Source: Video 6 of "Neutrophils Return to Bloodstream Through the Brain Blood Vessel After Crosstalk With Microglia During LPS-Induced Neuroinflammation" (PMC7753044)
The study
The authors image the brains of living, anaesthetised mice through a cranial window in the right hemisphere, and test how neutrophils and microglia respond to inflammation induced by lipopolysaccharide (LPS, 1 mg/kg injected into the abdomen daily for 2 days; imaging 6 h after injection).

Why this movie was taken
It is part of the set that looks at microglia and neutrophils together in inflamed brain parenchyma. The mouse is CX3CR1-GFP/+. Green: microglia (GFP). Red: neutrophils (PE-conjugated anti-Ly6G antibody, injected intravenously). Blue: blood vessels (CF405M-conjugated lectin, wheat germ agglutinin, injected intravenously). Single panel with a colour key below; the caption mentions a white arrow added by the authors. Stacks were acquired in 1 µm steps over a depth of 40-50 µm, about one per minute. The printed clock runs from 0 to about 51 min; some frames are repeats. The printed scale bar is 30 µm (the related still figure states 40 µm).

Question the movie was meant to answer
In inflamed brain tissue containing neutrophils, what do the microglia and their processes do over time, and where?

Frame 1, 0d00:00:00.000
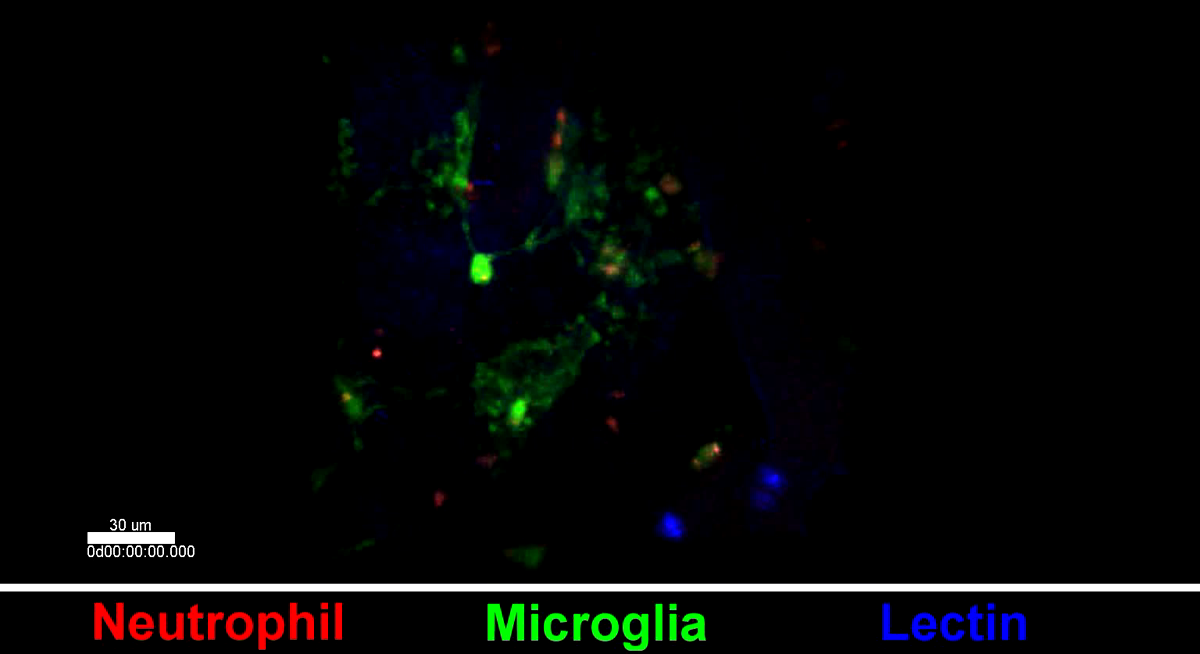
Microglia are the brain's resident macrophages. In healthy tissue their cell bodies stay largely in place while fine processes extend and retract, sampling the surroundings through receptors for ATP and other damage signals. Neutrophils are normally kept within the blood, but systemic LPS activates endothelium and microglia and can draw them into brain tissue. The experiment asks whether microglia then direct their processes toward neutrophils, contact them or engulf them.

At this starting point the microglia already look uneven in form. One compact, CX3CR1-GFP-bright cell body sends out two long, thin processes: one leads to a thickened, bushy arbor with a small Ly6G-positive object at its base, the other toward a patch of GFP-positive material mixed with Ly6G signal. A neighbouring cell spreads a broad, dense mesh of processes. This fits reactive microglia, though one time point cannot show that LPS caused it.

Several Ly6G objects are only a few micrometres wide, smaller than a whole neutrophil, so they may be fragments or partly sampled cells. Where both signals overlap, uptake, close apposition or autofluorescence are all possible. Lectin faintly outlines one broad band with a straight edge along one side of the tissue, probably a vessel, with a few strongly lectin-positive bodies at its lower end. Most Ly6G objects have no lectin wall around them, so I cannot yet say which neutrophils have left the blood.

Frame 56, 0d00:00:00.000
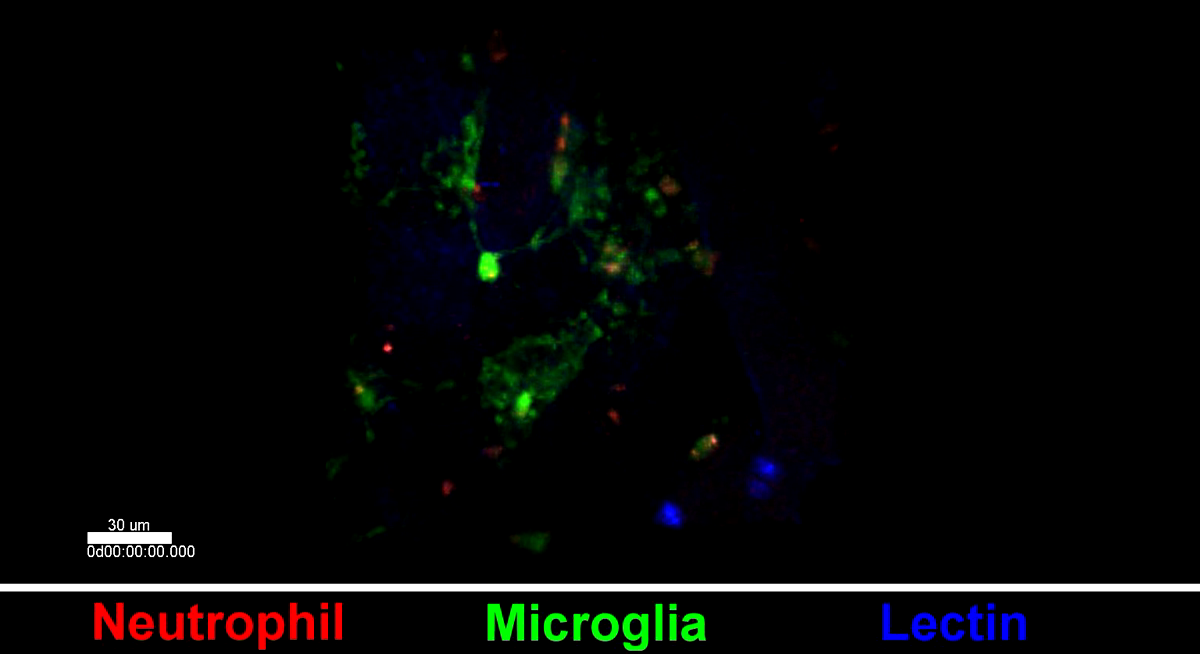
The cells have not had time to act yet: the clock still reads zero, and the small shared displacement is the rendered view being rescaled, not migration. The microglial cell bodies, their processes and the Ly6G objects keep the same arrangement, so this remains the baseline.

The authors' arrow picks out the patch beside the compact CX3CR1-GFP-bright cell, where Ly6G signal lies among faint microglial processes. If microglia are responding to neutrophils, this is a place to look for processes converging, wrapping or retracting. In other settings, ATP from damaged cells draws processes in through P2Y12 within minutes, fast enough to follow at one stack per minute. Whether such a cue acts here is unknown.

One correction: that cell's second process can be followed only to a diffuse GFP-positive area near the elongated Ly6G object, so its connection to the mixed patch is not established.

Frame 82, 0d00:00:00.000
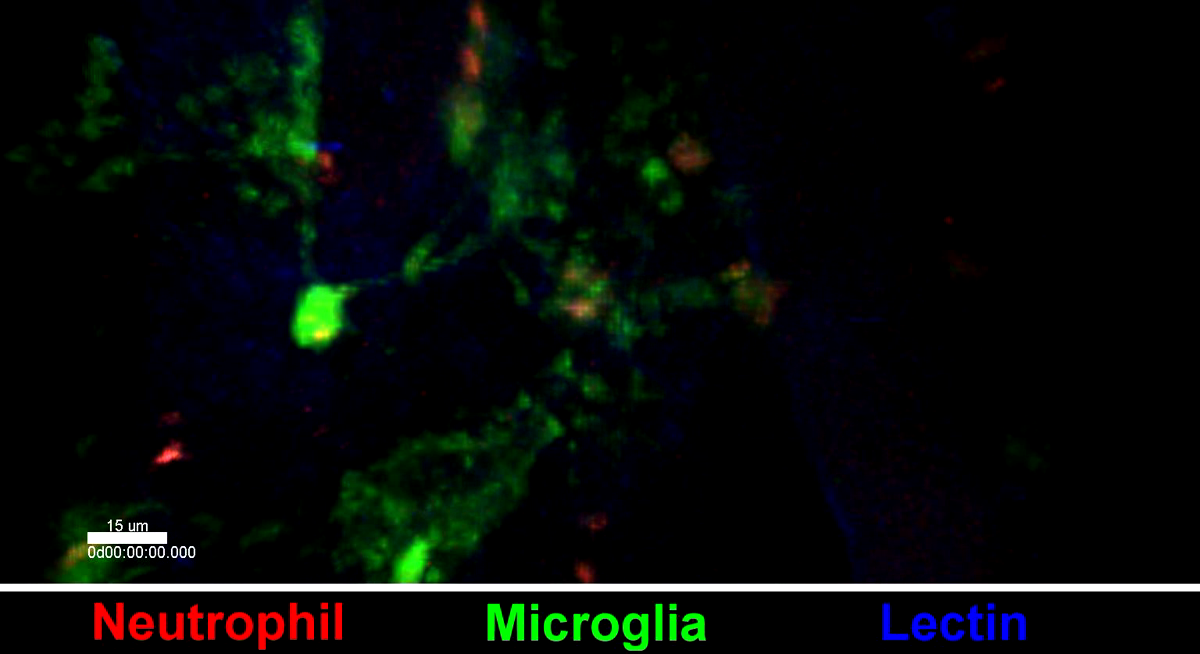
The microglia have done nothing new: the clock still reads zero and the view has only been magnified, so apparent spreading or displacement of cells is not growth or migration.

The closer view does refine the starting anatomy. The compact CX3CR1-GFP-bright cell's second process thickens partway along and seems to fork, one strand running toward the GFP-positive area below the elongated Ly6G object. Such thickenings could be branch points or sites of local remodelling; only time will tell. The mixed Ly6G/GFP patch is roughly 8–10 µm across, about neutrophil size, so it could be a whole neutrophil with microglial processes against or around it. The yellowish spot inside the compact cell body could be ingested material, but autofluorescent lysosomes or signal overlap would look similar; such autofluorescence is present in microglial lysosomes even in young adult mice (PMC10624656).

The straight edge of the lectin-positive band, probably a vessel wall, begins near another mixed object, which might therefore be perivascular.

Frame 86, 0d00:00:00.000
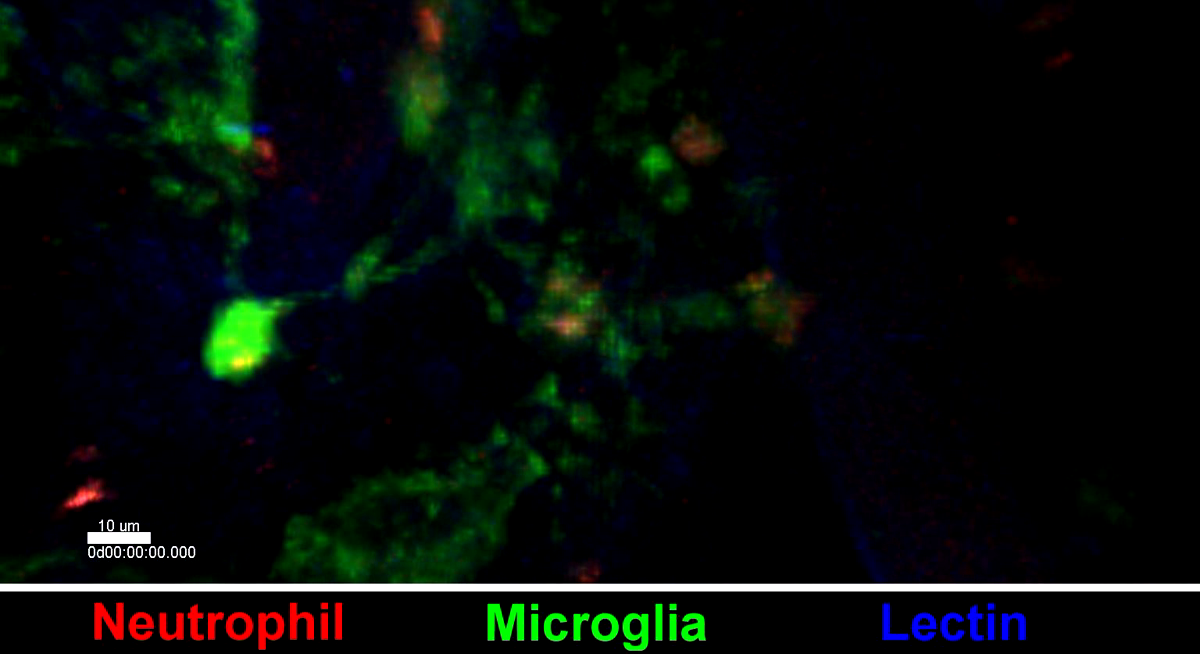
The microglia are still at their starting point: the clock reads zero and the view is only being enlarged, so no process has extended or retracted and no neutrophil has moved.

The larger view does give distances to judge later movement against. Near the mixed Ly6G/GFP patch, a short process hangs from the diffuse GFP-positive area and ends in a small swelling, roughly 10 µm short of the patch in projection. In other work, microglial processes drawn by ATP often carry bulbous tips and advance about 1–2 µm per minute, so this one could close such a gap in five to ten minutes if it were attracted. A swollen tip alone does not show that it is.

The small Ly6G object at the base of the bushy arbor lies against a short lectin-positive streak. The streak is straight, about 7–9 µm long and very thin, as a lectin-labelled cell or particle in flowing blood would look if it crossed the plane during a few scan lines. Either that or a piece of capillary would place the object in or beside a vessel; trapped lectin is another possibility.

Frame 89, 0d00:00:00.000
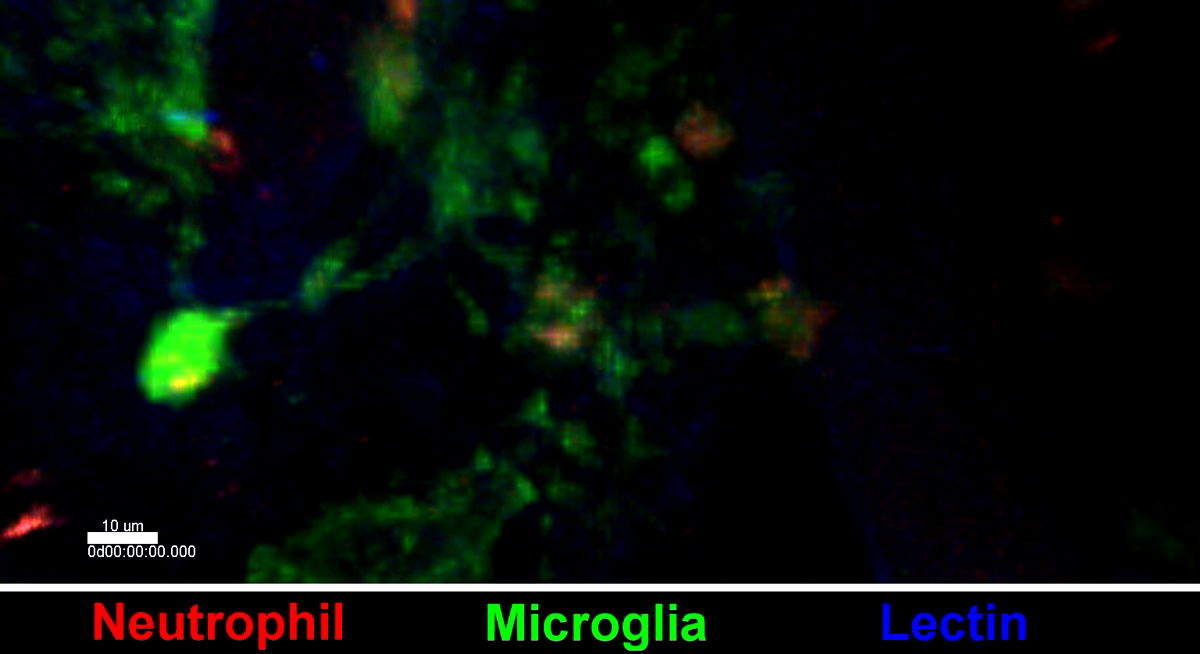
The microglia and neutrophils have still done nothing: the clock reads zero and the view is only being enlarged, so the outward shift of the compact cell is not migration.

That cell's body appears about 10 by 15 µm in this view, large for a resting microglial soma (usually below 10 µm). This could fit the swelling of reactive microglia, but bright GFP blurs the edge, the long axis runs into the root of its processes, and a cell nearer the viewer than the scale bar would look too big, so size alone is weak evidence. CX3CR1-GFP also marks brain-border macrophages and some monocytes. Its yellowish spot sits at the pole opposite its two processes, whether that is ingested cargo or autofluorescent lysosome.

The Ly6G object at the base of the bushy arbor has a brighter rim around a dim centre. Ly6G is a surface protein, so a rim would suit a small neutrophil profile or a membrane-bound fragment, but this is near the resolution limit.

One correction: the swollen process tip is nearer 7–8 µm from the edge of the mixed Ly6G/GFP patch; about 10 µm is the distance to its centre.

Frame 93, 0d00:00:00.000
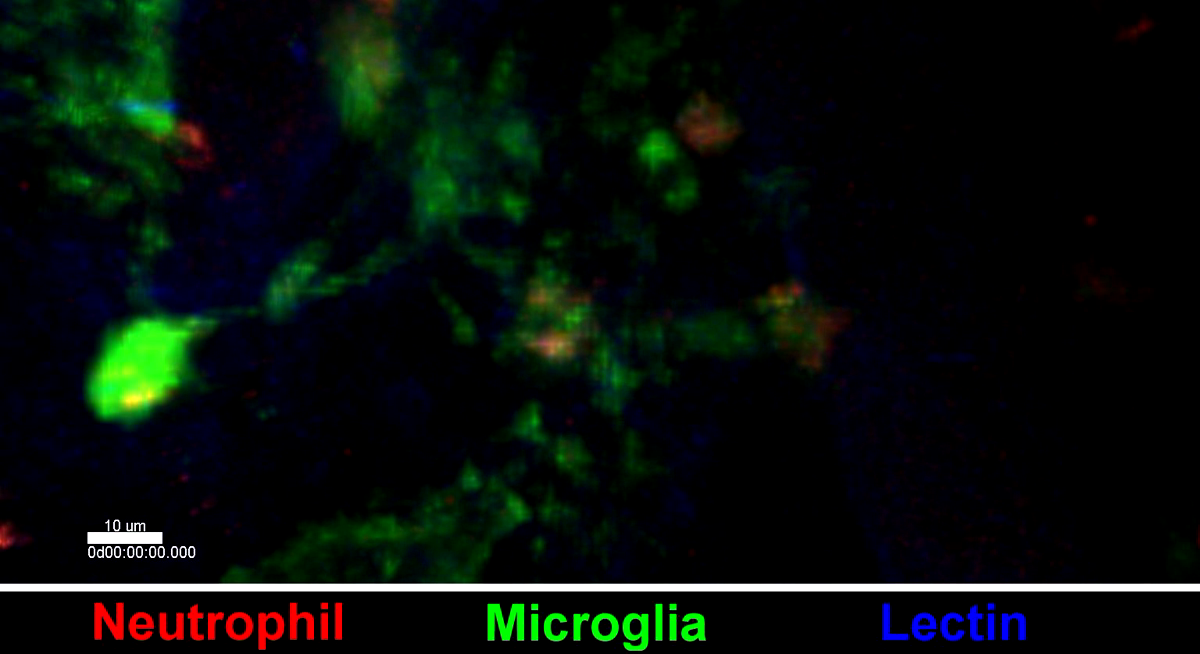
The microglia and neutrophils are still at their starting state: the clock reads zero, and the cells and scale bar enlarge together, so no process has grown and no cell has migrated. Nothing here yet tests whether microglia respond to neutrophils.

One more baseline contact site deserves attention. A rounded Ly6G-positive object, about 7–8 µm across and so a plausible whole neutrophil profile, lies within a micrometre or two of a pair of small CX3CR1-GFP-positive bodies, each about 4–5 µm wide. They are too small to be typical microglial somata, so they are probably swollen process endings or processes cut by the sampled volume. The lower one has a dimmer centre, which could suggest a curled or cup-like ending, but an optical slice through a bent process would look the same. Later, engulfment would require GFP to close around the Ly6G object, whereas surveillance would give only brief touching and withdrawal.

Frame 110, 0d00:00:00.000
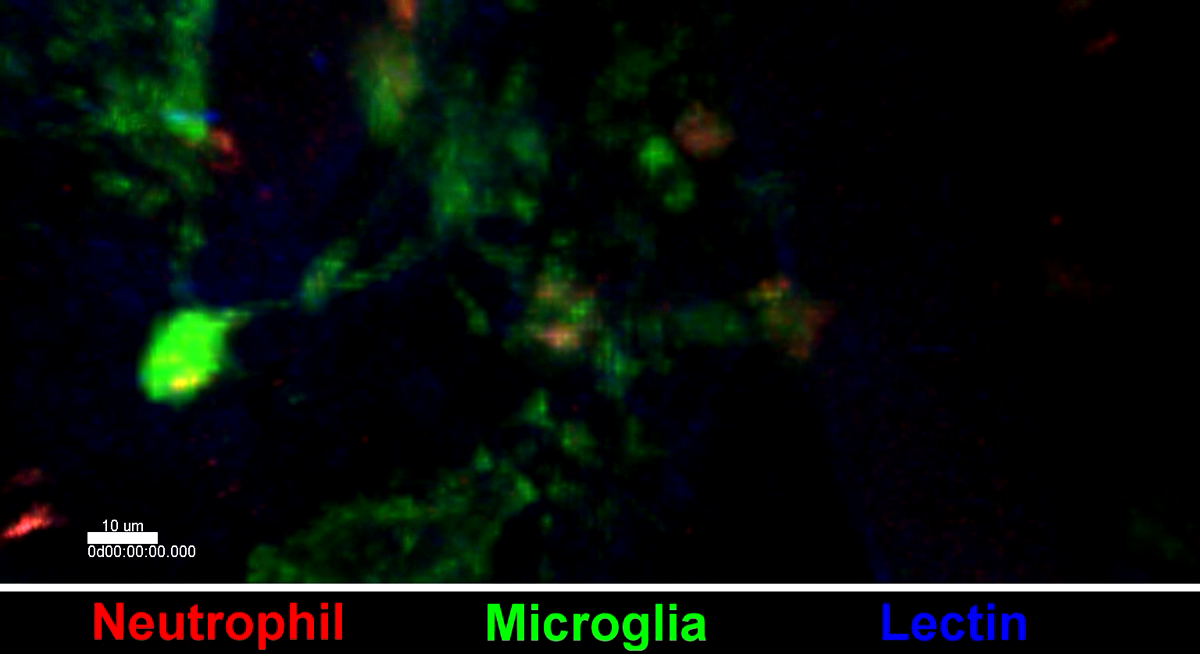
The microglia and neutrophils are still at their starting state: the clock reads zero, and the view has stopped enlarging and begun to pull back, so the compact CX3CR1-GFP-bright cell is neither shrinking nor migrating.

The wider view brings in a useful comparison. A strongly Ly6G-positive elongated object, about 7–8 µm long, lies below that cell with almost no microglial process around it. Its shape would suit a neutrophil crawling or squeezed in a capillary, but no lectin-positive wall shows which. The object itself is not purely Ly6G-positive: it also carries about a third as much signal in the GFP channel and in the lectin channel. A very bright antibody label spilling into both could do this, but so could autofluorescent debris, which emits broadly. Mixed signal in the other patches therefore cannot by itself show microglial contact or uptake. The object also suggests that not every neutrophil-like body has microglial processes against it at baseline.

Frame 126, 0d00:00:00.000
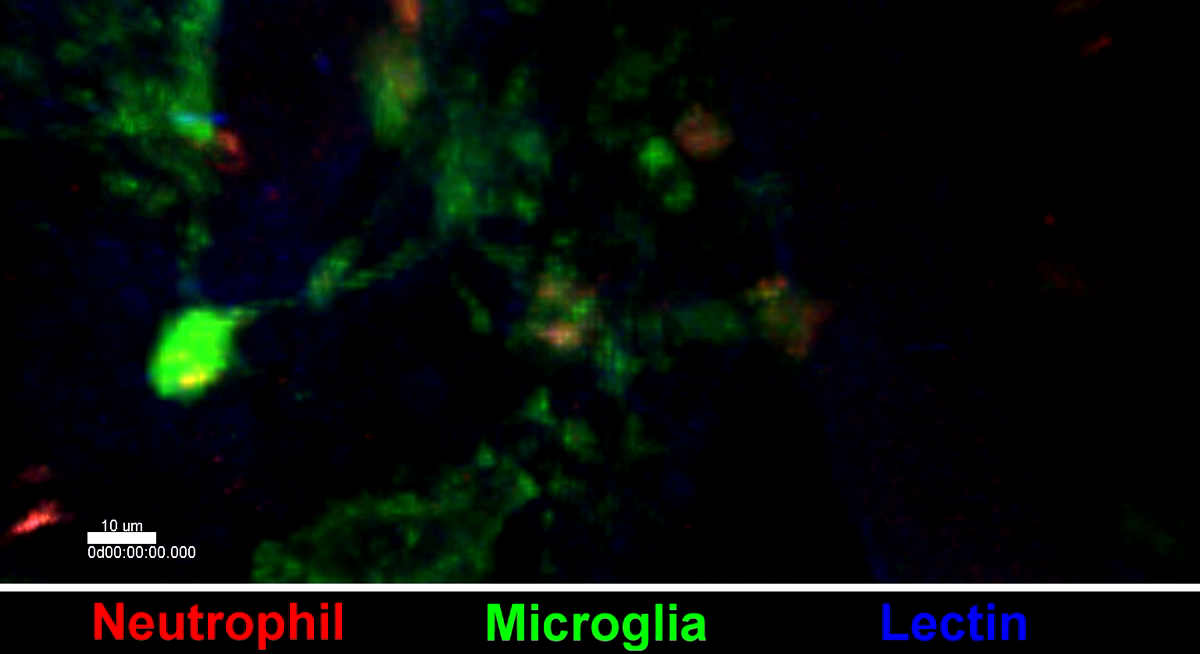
The microglia and neutrophils still have had no time to act: the clock reads zero and the view is only pulling back, so the inward drift of the compact CX3CR1-GFP-bright cell and the outlying Ly6G objects is not migration. The mixed Ly6G/GFP patch and the nearby process endings keep their arrangement, with no sign of wrapping or retraction.

The compact cell does give a little more baseline detail. A fainter second yellowish spot lies inside its body above the bright one, so the overlapping signal is not confined to a single inclusion. Several such compartments would fit lysosomes or phagosomes, whether filled with Ly6G-labelled material or simply autofluorescent; a neutrophil lying above or below the cell remains possible. Besides its two long processes, this soma has a faint, short spur on the side facing the tissue below the forked process, which could be a budding or withdrawn process, or one leaving the sampled plane.

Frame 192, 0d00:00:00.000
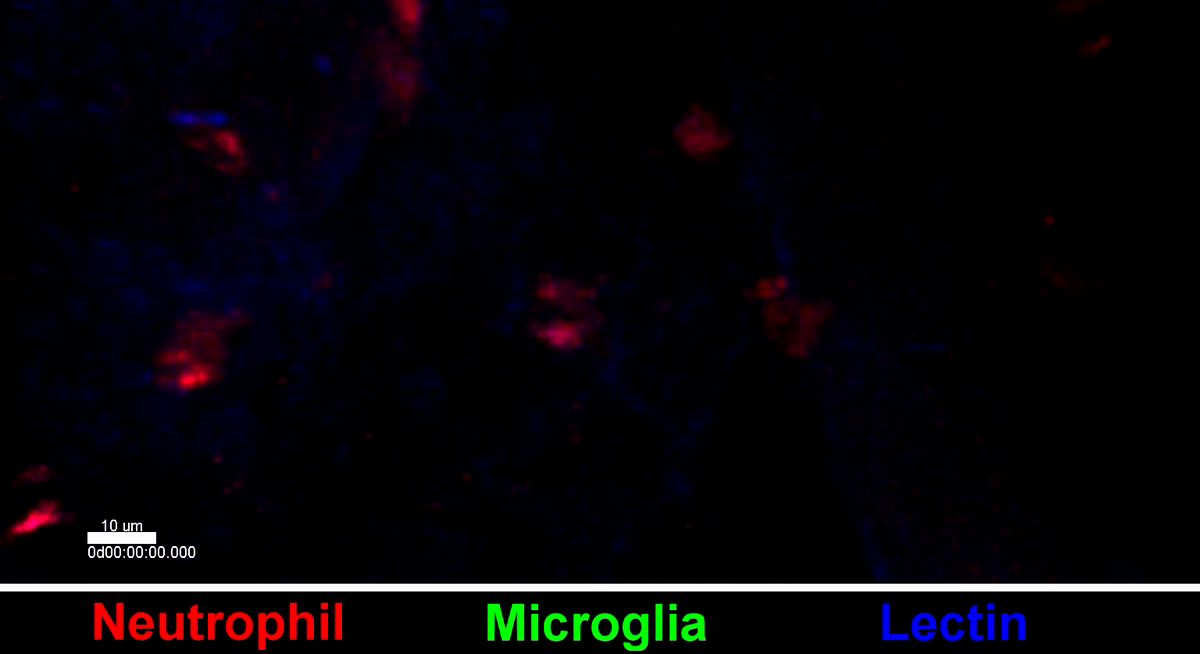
The microglia and neutrophils still have not moved: the clock reads zero and the microglial GFP is simply switched off and on, with every cell returning unchanged. Hiding GFP does show what lies beneath it. Inside the compact cell, two or more bright spots about 3 µm apart sit in a weaker Ly6G-channel haze that follows the soma into the root of its process. The haze is probably GFP spilling into that channel or cytoplasmic autofluorescence; the spots are better candidates for phagosomes or lysosomes, though neither is proven to hold neutrophil material.

The arrowed patch resolves into two Ly6G-rich lobes about 6 µm apart with weaker signal between. They could be opposite edges of one neutrophil, with microglial processes across it, or separate fragments.

One correction: the Ly6G object at the base of the bushy arbor continues beneath the microglial GFP beside the lectin streak and is about 8–9 µm long, so it could be a whole neutrophil.

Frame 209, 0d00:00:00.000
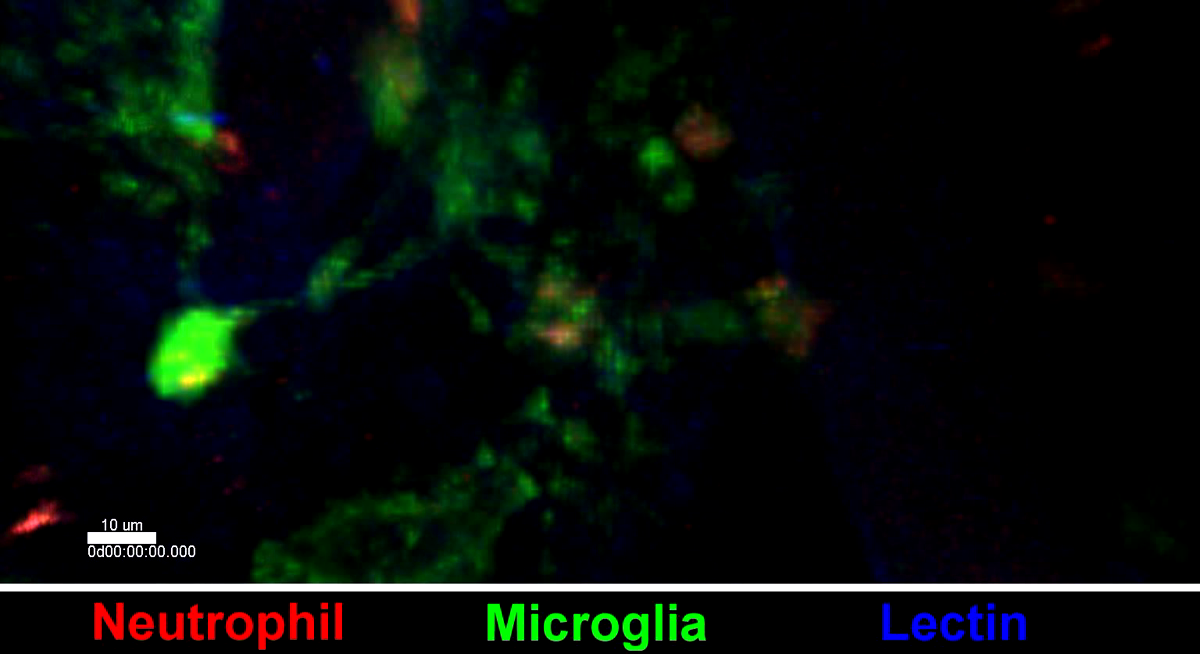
The microglia and neutrophils are unchanged: the clock reads zero, the GFP display is simply restored, and every soma, process and Ly6G object returns to the same place.

Comparing the two views does help to separate contact from signal overlap. The bushy arbor and the broad microglial mesh have clear GFP but almost no matching Ly6G-channel signal, so GFP spill cannot easily explain the mixed patches, where GFP is weaker. It remains plausible for the haze in the very bright compact soma. The paired small GFP bodies also lack Ly6G signal, so they show no sign of having ingested neutrophil material.

The arrowed lobes have a pinkish tint without GFP, because lectin-channel signal reaches about a third of the Ly6G signal there. The isolated elongated Ly6G object shows the same tint, while the rounded Ly6G object and the small outlying ones show less. Wheat germ agglutinin can bind leukocyte surface sugars, but autofluorescent debris would also span several channels, so a whole labelled neutrophil is not the only reading of the arrowed patch.

